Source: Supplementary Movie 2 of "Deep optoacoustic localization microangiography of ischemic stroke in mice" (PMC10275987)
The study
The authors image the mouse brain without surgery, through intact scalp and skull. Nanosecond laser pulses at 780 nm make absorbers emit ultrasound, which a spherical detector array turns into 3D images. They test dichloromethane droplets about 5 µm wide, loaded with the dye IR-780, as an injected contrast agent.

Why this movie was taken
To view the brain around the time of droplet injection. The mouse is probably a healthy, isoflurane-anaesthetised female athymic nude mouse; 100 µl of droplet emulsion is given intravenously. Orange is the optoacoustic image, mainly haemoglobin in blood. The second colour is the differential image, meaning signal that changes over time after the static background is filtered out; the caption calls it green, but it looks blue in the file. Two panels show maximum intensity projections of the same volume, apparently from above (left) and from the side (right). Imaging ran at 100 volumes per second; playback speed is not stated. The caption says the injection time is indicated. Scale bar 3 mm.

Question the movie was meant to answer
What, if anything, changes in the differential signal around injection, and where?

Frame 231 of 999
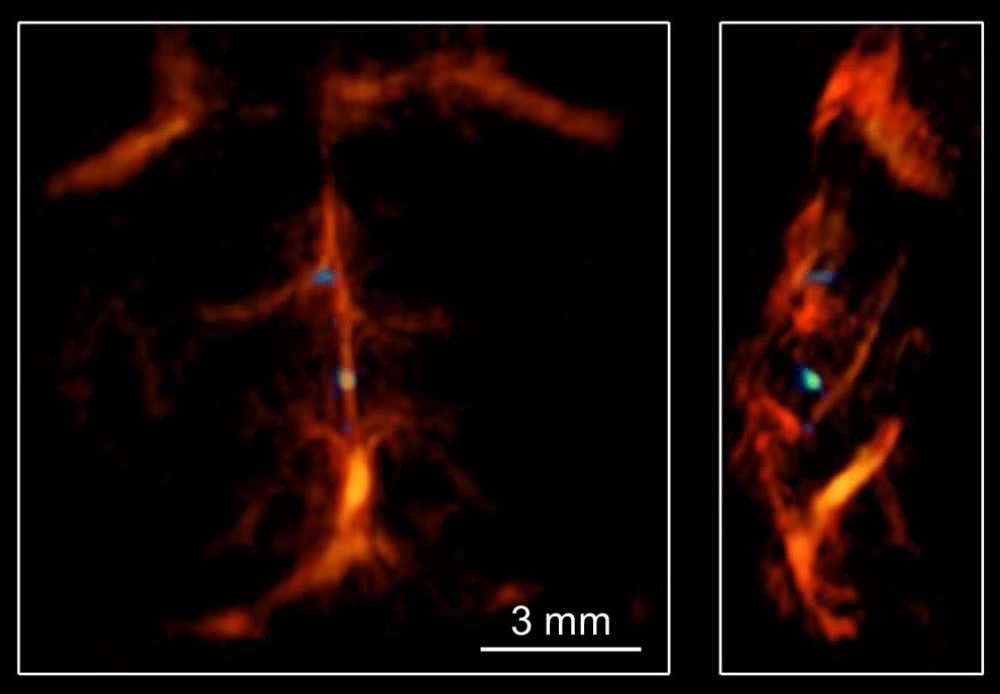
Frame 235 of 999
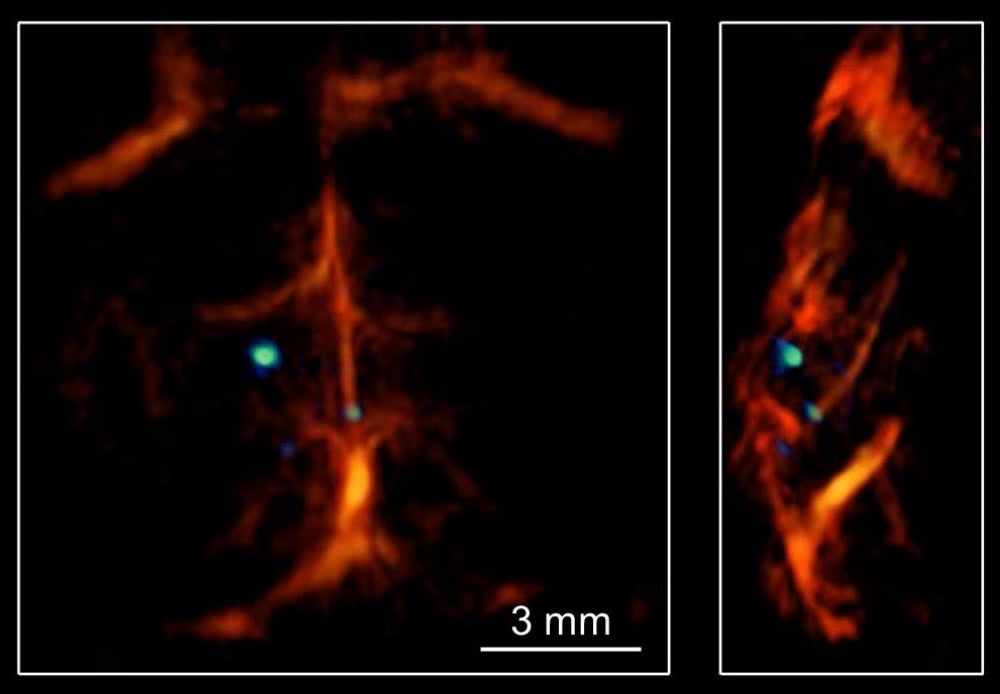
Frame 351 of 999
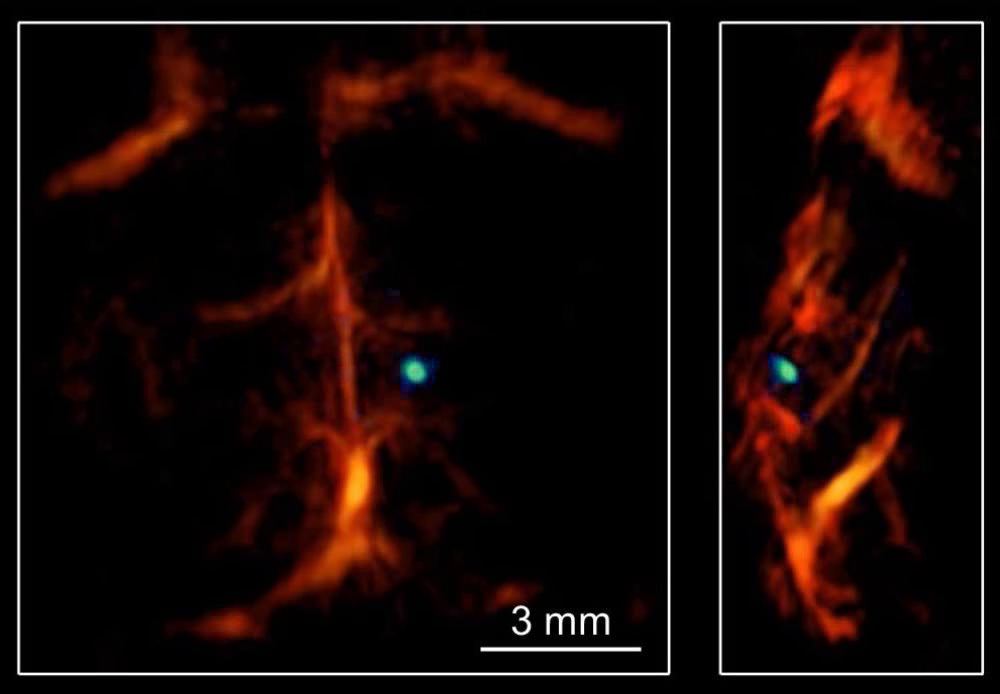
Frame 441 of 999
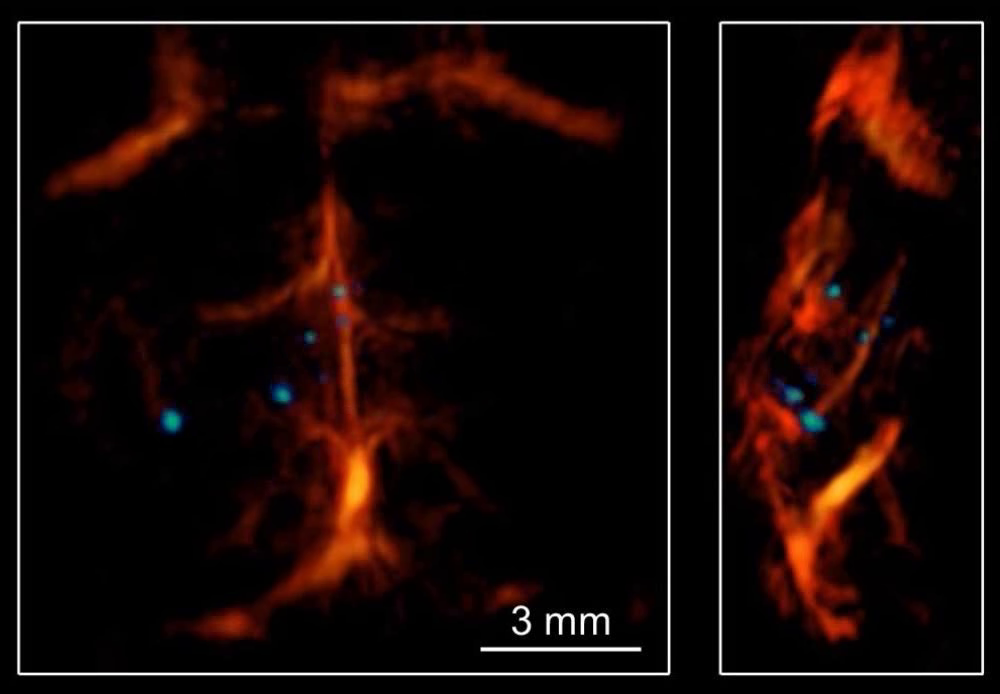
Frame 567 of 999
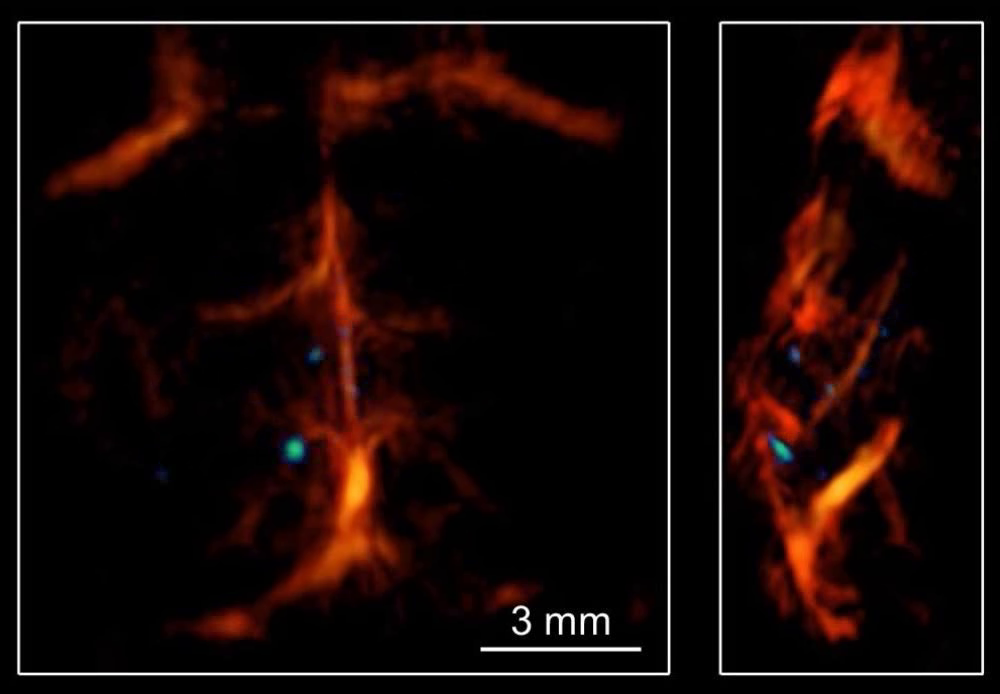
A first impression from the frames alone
Single droplets trace two opposed arterial supplies that meet along a narrow zone, a possible functional watershed. Seen: earlier tracking found 99 of 110 medial steps outward and all 29 far-lateral steps inward, with the two sets slowing as they approach each other (lateral foci at 400, 441, 485, 713, 884, 911-913; medial ones at 235, 681-685, 799). Established: mouse anterior and middle cerebral pial branches join end to end along a watershed (PMC10621965). Inference: opposed pressures make flow slow or stagnate there, so a non-invasive droplet movie may locate the functional border of the two territories, not only its anatomy. In stroke, this border should shift or reverse.

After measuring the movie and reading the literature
Droplets show two arterial trees feeding opposite ways
In one hemisphere of one mouse brain, injected droplets mostly run outward near the midline (42 of 46 tracks) and inward at the side (17 of 18), as two neighbouring arterial trees should; the movie does not show whether blood stalls where they meet.

What cannot be tested comes first: these files do not show whether the two sets of vessels join, do not identify vessels independently, and give flow direction in one recording of one mouse.

Blood reaches the top of the mouse cortex from arteries climbing the midline and from arteries climbing the side. Droplets in this movie trace two opposed sets of vessels. In the hemisphere with faint lateral vessels, 42 of 46 tracks at 0.5-1.7 mm from the midline move outward and 17 of 18 beyond 2.3 mm move inward. The result survives a 0.2 mm midline shift and a stricter track length, but the narrow band between is sparse and unstable, so the line is placed only roughly near 2 mm. With frames shuffled, tracks almost vanish.

The lateral set is probably arterial. Of 20 tracks, 16 end slower than they began, speed falls toward the midline, and 43 of 46 pairs starting close together spread apart. One result goes against this: of 17 pairs of longer tracks ending close together, 13 had converged. Pairs share tracks, so neither count is decisive, and a venous minority remains possible.

Stagnation at the border is not shown. Medial droplets lose nearly half their three-dimensional speed. Of 22 left medial tracks, 13 first halve their in-plane speed within 1.5 mm of the midline and 9 do so farther out, so slowing near the line does occur. But outward droplets in the other hemisphere, where hardly any opposing flow is seen, slow too (5 of 5 in three dimensions), though that is few. Of 33 medial tracks in both hemispheres, 19 end deeper than their shallowest point, probably entering penetrating arterioles. Descent alone is not the cause, since 10 of 12 left tracks that do not descend also slow. Smaller downstream vessels would explain both, which is inference. No track crosses the gap, yet the clutter filter and weak light could hide slow or dim droplets.

All four main figures and six supplementary figures were opened. They show both trees and unsigned speed; none maps direction or a border. Movie 1 appears to be the same recording; Movies 3 and 5 carry no direction.

The biology is established. The nearest paper, PMC10621965, describes low flow at the border of the two arterial territories and its shift after occlusion; others report reversal. What remains is a possible method use: locating the sign change through intact skull from a short recording.

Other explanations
1. Lateral inward tracks are veins draining toward the midline sinus (about 10%). For: inward is the venous direction; 4 of 20 end faster; pairs that end close had often converged (13 of 17 longer ones). Against: 16 of 20 slow down, speed falls toward the midline, and 43 of 46 close-starting pairs spread apart.
2. Stagnation in joined collaterals (about 10%). For: no crossers, low counts at 1.75-2.5 mm, and 9 of 22 medial tracks first halve their speed beyond 1.5 mm. Against: the other 13 of 22 halve it nearer the midline (median 1.40 mm), and outward tracks in the other hemisphere, where hardly any opposing flow is seen, also slow (8 of 9 in plane; 5 of 5 in 3D). The filter drops the first 20 singular vectors and might hide stalled droplets.
3. Slowing is only projection of a descent. Not sufficient: 3D speed also falls, and 10 of 12 non-descending left tracks slow.
4. Low light makes droplets vanish (about 25% as a contributor to the gap). The paper says this of disappearing droplets; brightness falls to 0.3-0.4 of maximum at track ends.
5. Linking artefact (under 2%): shuffling removes the tracks.

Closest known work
Nearest: PMC10621965 (passages opened). Mouse surface arteries on both sides of the ACA-MCA watershed; near-equal baseline pressures give low collateral flow; occlusion reverses it and shifts the line toward the MCA territory. Same: opposed supplies, low border flow, predicted shift. Differs: two-photon data plus model, not droplet tracking through skull. What is left as new is only a map of lateral flow sign from droplets through the skull.
PMC7067739 (passages opened): rats, absent or low flow in distal ACA-MCA anastomoses before occlusion, reversed flow after.
PMC11526934 (passages opened): mice, direction mapped in a cranial window, reversed after occlusion.
PMC12160020 (passages opened): optoacoustic flow direction toward or away from the transducer.
PMC9048085 (passages opened): 3D ultrasound localization, velocity signed along depth.
PMC13237839 (passages opened): review; localization methods map flow direction.
PMC13087747 (opened): one passage returned, not on flow direction.

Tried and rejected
Stagnation: not shown, not excluded. My earlier statement that medial slowing is complete by about 1.5 mm is withdrawn, since 9 of 22 tracks halve speed beyond it. Descent as the sole cause of slowing: rejected, 10 of 12 non-descending tracks slow too. Clean arterial divergence: weakened by 13 of 17 converging end-near pairs. Linking artefact: rejected by shuffling. Movies 1, 3 and 5 as replication: rejected as dependent or undirected. A check was a failed script, rerun as a check.

